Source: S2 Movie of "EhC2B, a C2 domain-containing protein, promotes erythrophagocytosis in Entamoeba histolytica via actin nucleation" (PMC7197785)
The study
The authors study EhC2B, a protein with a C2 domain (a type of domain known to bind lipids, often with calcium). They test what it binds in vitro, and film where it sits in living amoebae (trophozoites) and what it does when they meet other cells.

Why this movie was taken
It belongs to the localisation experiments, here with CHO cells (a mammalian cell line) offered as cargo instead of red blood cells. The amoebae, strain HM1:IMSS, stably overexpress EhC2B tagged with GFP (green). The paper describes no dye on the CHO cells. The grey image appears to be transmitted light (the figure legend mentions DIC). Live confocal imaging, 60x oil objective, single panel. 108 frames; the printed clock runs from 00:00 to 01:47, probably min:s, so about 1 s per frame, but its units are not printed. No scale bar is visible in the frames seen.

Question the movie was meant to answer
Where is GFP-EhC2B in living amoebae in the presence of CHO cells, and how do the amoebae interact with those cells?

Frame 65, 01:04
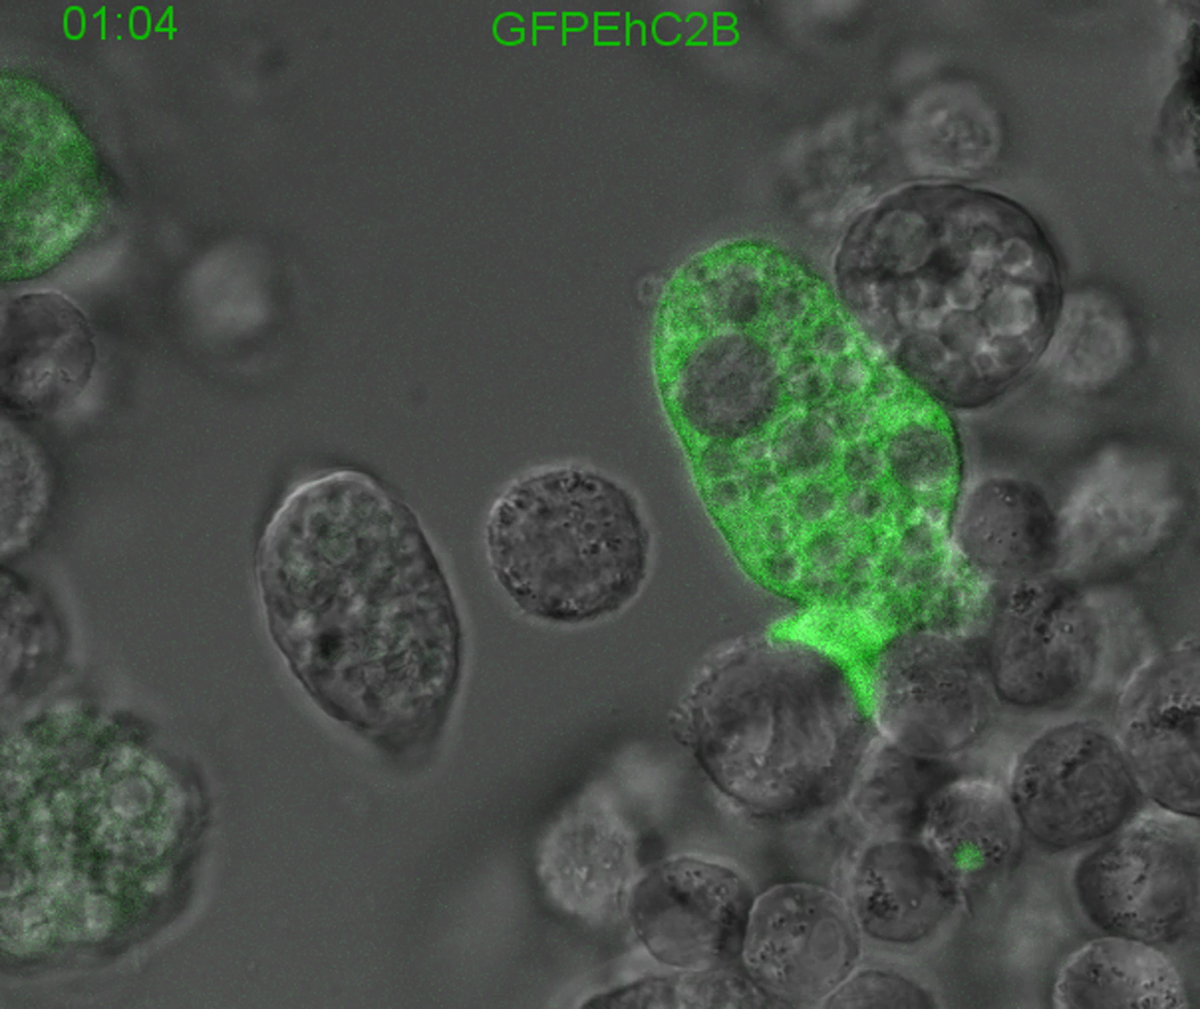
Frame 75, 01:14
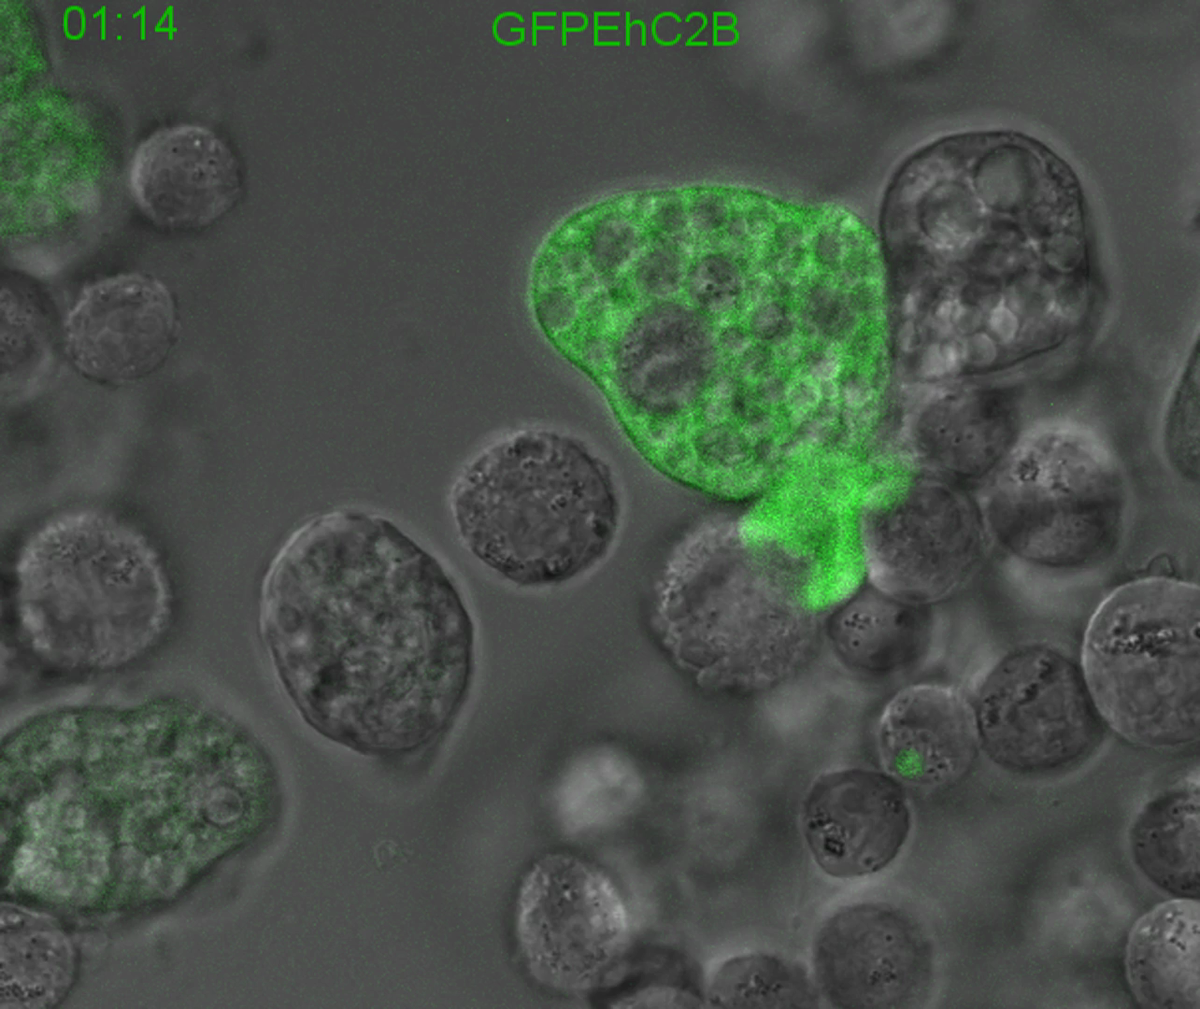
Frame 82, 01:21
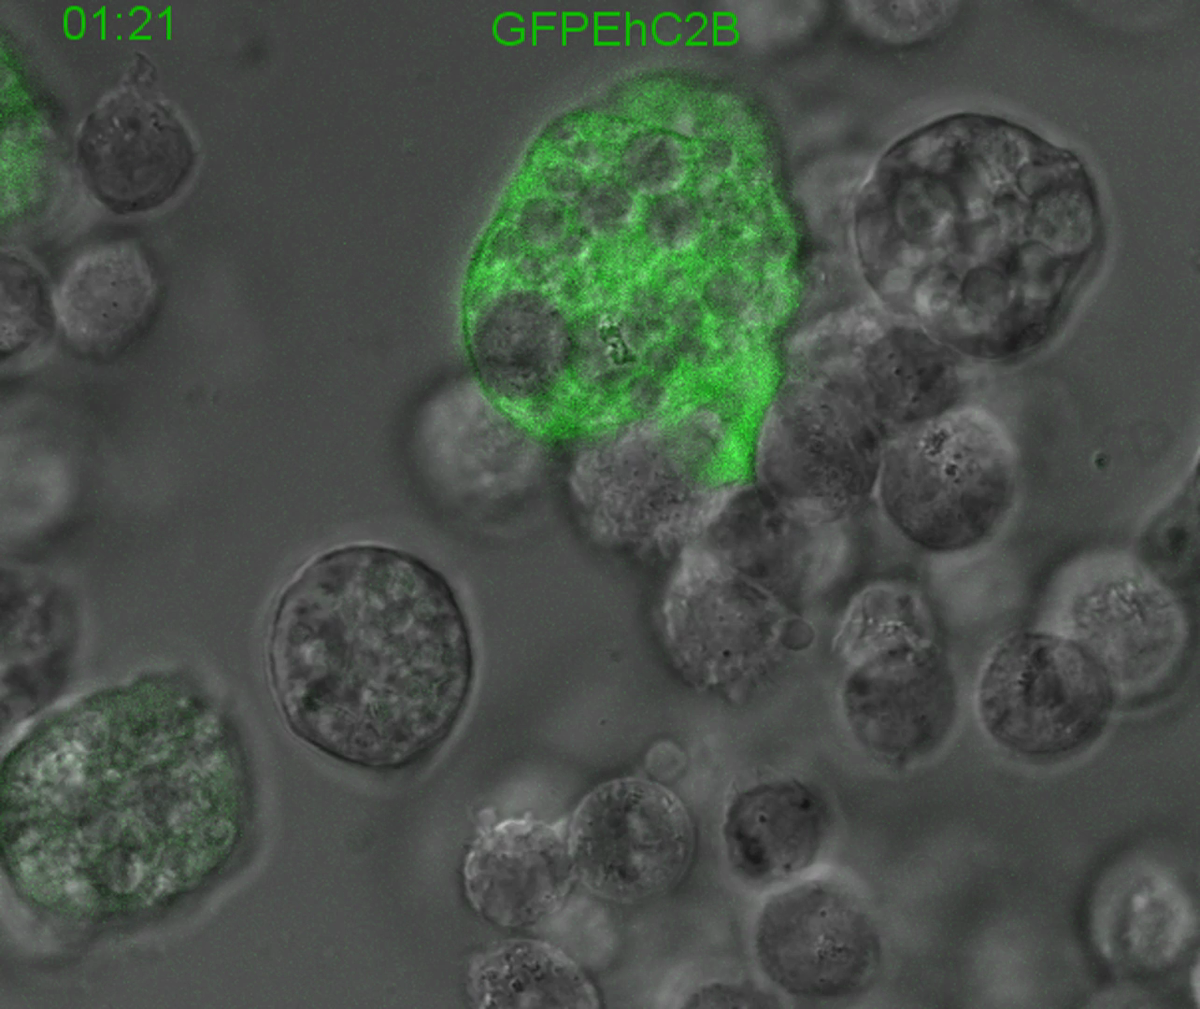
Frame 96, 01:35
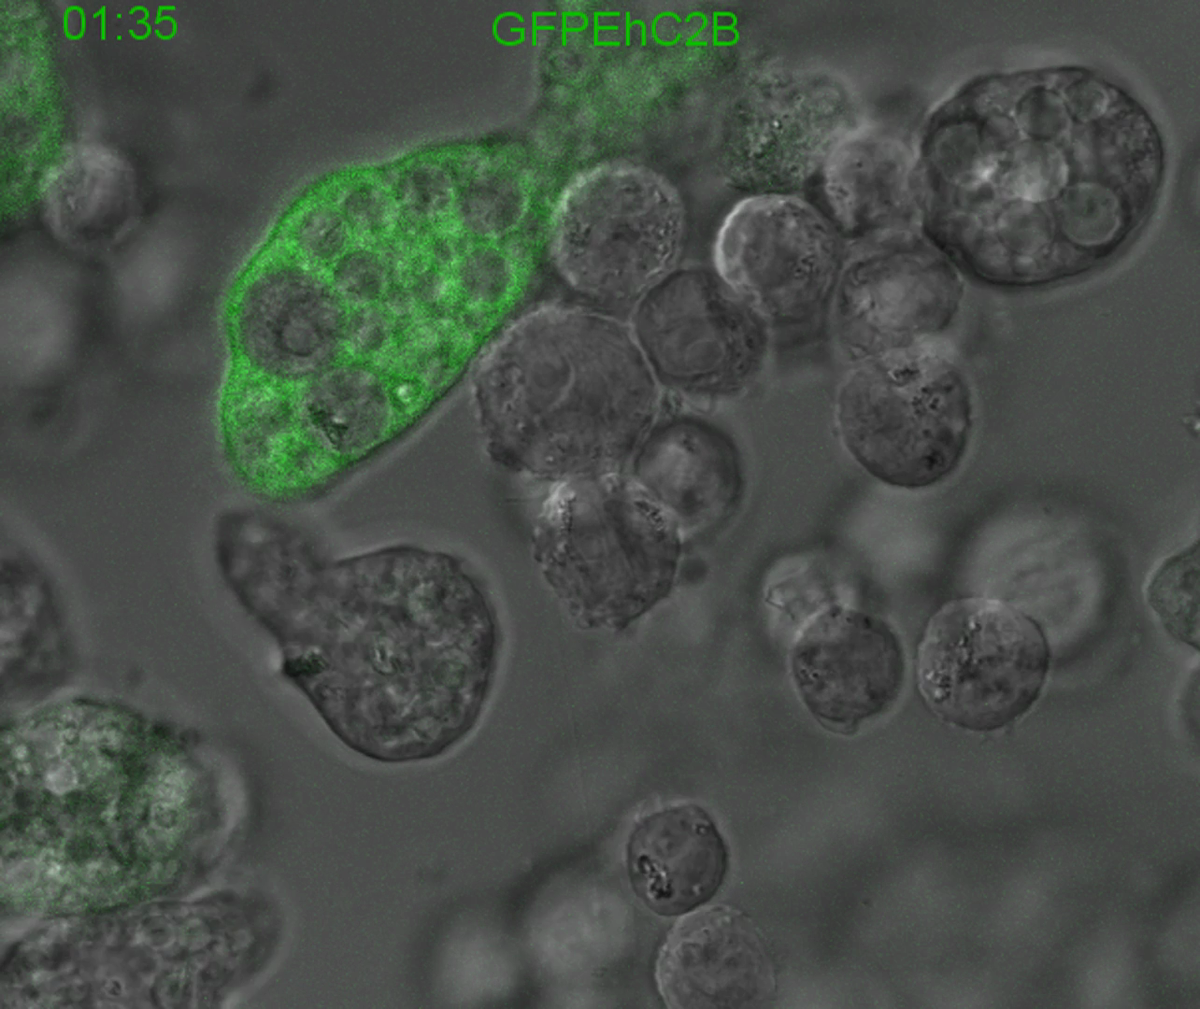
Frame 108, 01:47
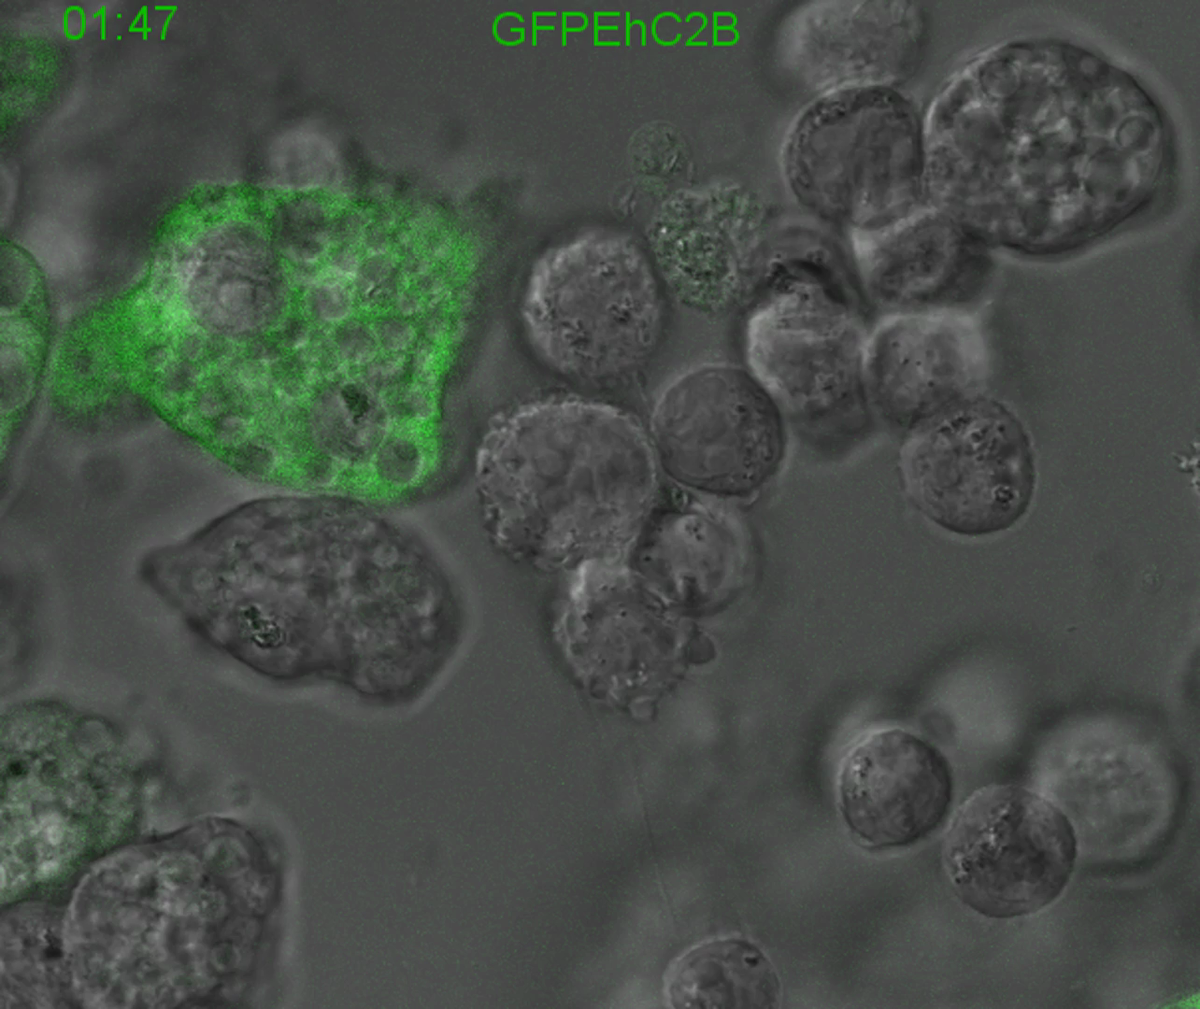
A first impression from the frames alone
A GFP-positive spot stays inside the outline of a CHO-like cell that is not in visible contact with an amoeba. Frames: a compact GFP spot lies within a CHO-like cell at 01:04-01:16, disappears, then is present at 01:37-01:43 in what can plausibly be followed as the same cell. It shifts with that cell, and vanishes and returns as focus changes, so it sits at a particular depth. Other CHO-like cells lack such a spot. Inference: amoebic material could have been transferred to or taken up by the host cell, opposite to the expected feeding direction; a shed fragment stuck to the surface or host autofluorescence are simpler options.

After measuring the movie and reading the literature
Bright amoeba-like green spot carried by mammalian cell
In one movie, one mammalian (CHO) cell kept with GFP-tagged amoebae carries a single round green spot about as bright as the brightest amoeba's own cytoplasm; the spot moves with that cell, and it may be a piece shed by an amoeba, but neither its origin nor whether it is inside the cell was tested.

The tests that would decide the main question are missing: there is no z-stack, no CHO membrane dye, no CHO-only control and no other CHO movie. What follows concerns one CHO cell in one movie.

Entamoeba feeds on living cells by biting pieces from them, so material should move from the CHO cell into the amoeba. The first reader saw a green spot in one CHO cell and suggested traffic the other way. The spot is real. It emerges at frame 62, fades and returns with focus up to frame 77, is absent while the cell is imaged at its widest section, and comes back at frames 98-106. The cell and its neighbour can be followed by eye through the gap. Brightness is the same on both visits (66.6 and 67.7) and near the median of the brightest amoeba at frames 64-76 (64-66), while 0 of 5 measured CHO neighbours have signal. Noise and an overlying amoeba are unlikely, since the spot keeps its place in a moving cell with no amoeba nearby in plane at the end.

The likeliest source is a parcel of amoebic cytoplasm. One amoeba in S6 makes a GFP-filled bleb, though it seems to rejoin. Three results count against: no release is seen; the amoeba dimmed by about 20% and the spot did not; and published work reports that a cytoplasmic amoebic protein, EhRabB, did not attach to host cells. A fluorescent inclusion in the CHO cell remains possible.

Inside or outside is open. Fading on both focal sides leans towards inside, but the outline fits were poor and some bright frames broke the trend; steady brightness argues against an acid compartment.

Fig 3J changes the time scale: it shows the first frames of this movie labelled one minute apart. On that reading the spot spans about 44 min, long enough for uptake, and "no visible contact" is weak evidence because contacts between frames, or before frame 62, would be missed.

The source paper reports CHO trogocytosis and cup enrichment and does not mention the spot. Amoeba-to-host transfer is known for lectin, LPPG and the EhCPADH complex and for nanovesicles in macrophages. What is left as new is a micrometre-sized bright parcel in one live-imaged cell: a lead worth a z-stack with membrane dye and CHO-only controls, not a demonstrated transfer.

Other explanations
1. Amoebic fragment stuck to the outside of the cap (0.35). For: simplest amoebic route; off-equatorial; steady brightness. Against: it fades when focus moves further towards the pole (f71-73), where an outside object should stay sharp; weak because DIC depth is poor.
2. Autofluorescent inclusion, dead-cell material or a fluorescent particle in the CHO cell (0.25). For: single spot, no control; did not dim as the amoeba did; a dim amoeba holds round green vacuoles at frames 1-5 (peak 16-20). Against: those vacuoles are 3-4 times dimmer; 0 of 5 other CHO cells positive.
3. Tip of an amoeba above or below (under 0.03). For: a second GFP amoeba sinks out of focus nearby at frames 54-57. Against: the spot keeps its place while the cell moves over 100 px, and no amoeba is near it in plane at frames 98-106.
4. Noise, display scaling, bleed-through or codec artefact (under 0.01): smooth rise and fall, two visits, blank neighbours.
5. The cell is a small amoeba (under 0.02): granular DIC texture matches other CHO cells.

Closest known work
PMC3676397 (opened, passages), the nearest: after contact, the amoebic EhCPADH112 complex lies at MDCK tight junctions, and EhCP112 later in vesicles inside host cells; it cites contact-dependent transfer of Gal/GalNAc lectin and LPPG to enterocytes (Leroy 1995, not opened). Same: amoeba-to-host transfer. Differs: molecules by antibody at junctions; and the cytoplasmic protein EhRabB did NOT attach to host cells, which goes against easy transfer of cytosol.
PMC11537751 (opened, passages): amoebic EVs (means 122 and 300 nm by two methods) internalised by THP-1 macrophages at 24 h. Differs: about tenfold smaller, purified, professional phagocytes.
PMC5524646 (opened, passages): live imaging of CHO trogocytosis with GFP-kinases; usual direction only in passages read.
PMC6495370, PMC8941920 (listings only): host-to-amoeba transfer, the opposite direction.
Left as new: one micrometre-sized, cytoplasm-bright spot kept by a live-imaged CHO cell.

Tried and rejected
Spot detection over all 108 frames (printed hits): no other comparable round spot over a CHO cell. Other hits were judged weak, within amoebae, at frame edges or debris; a speck at f60 (peak 10) was not followed. A similar detector on S6 found the bleb at frame 6 only (1 of its 3 separated frames, so it can miss small blebs) and only frame-edge hits in S4, sampled every 10th frame. Circle fitting for depth failed in several frames and is not used as proof. Bleaching comparison did not match the amoeba. Six literature searches, on titles and abstracts only, found no report of a live amoebic cytoplasmic parcel in a host cell.

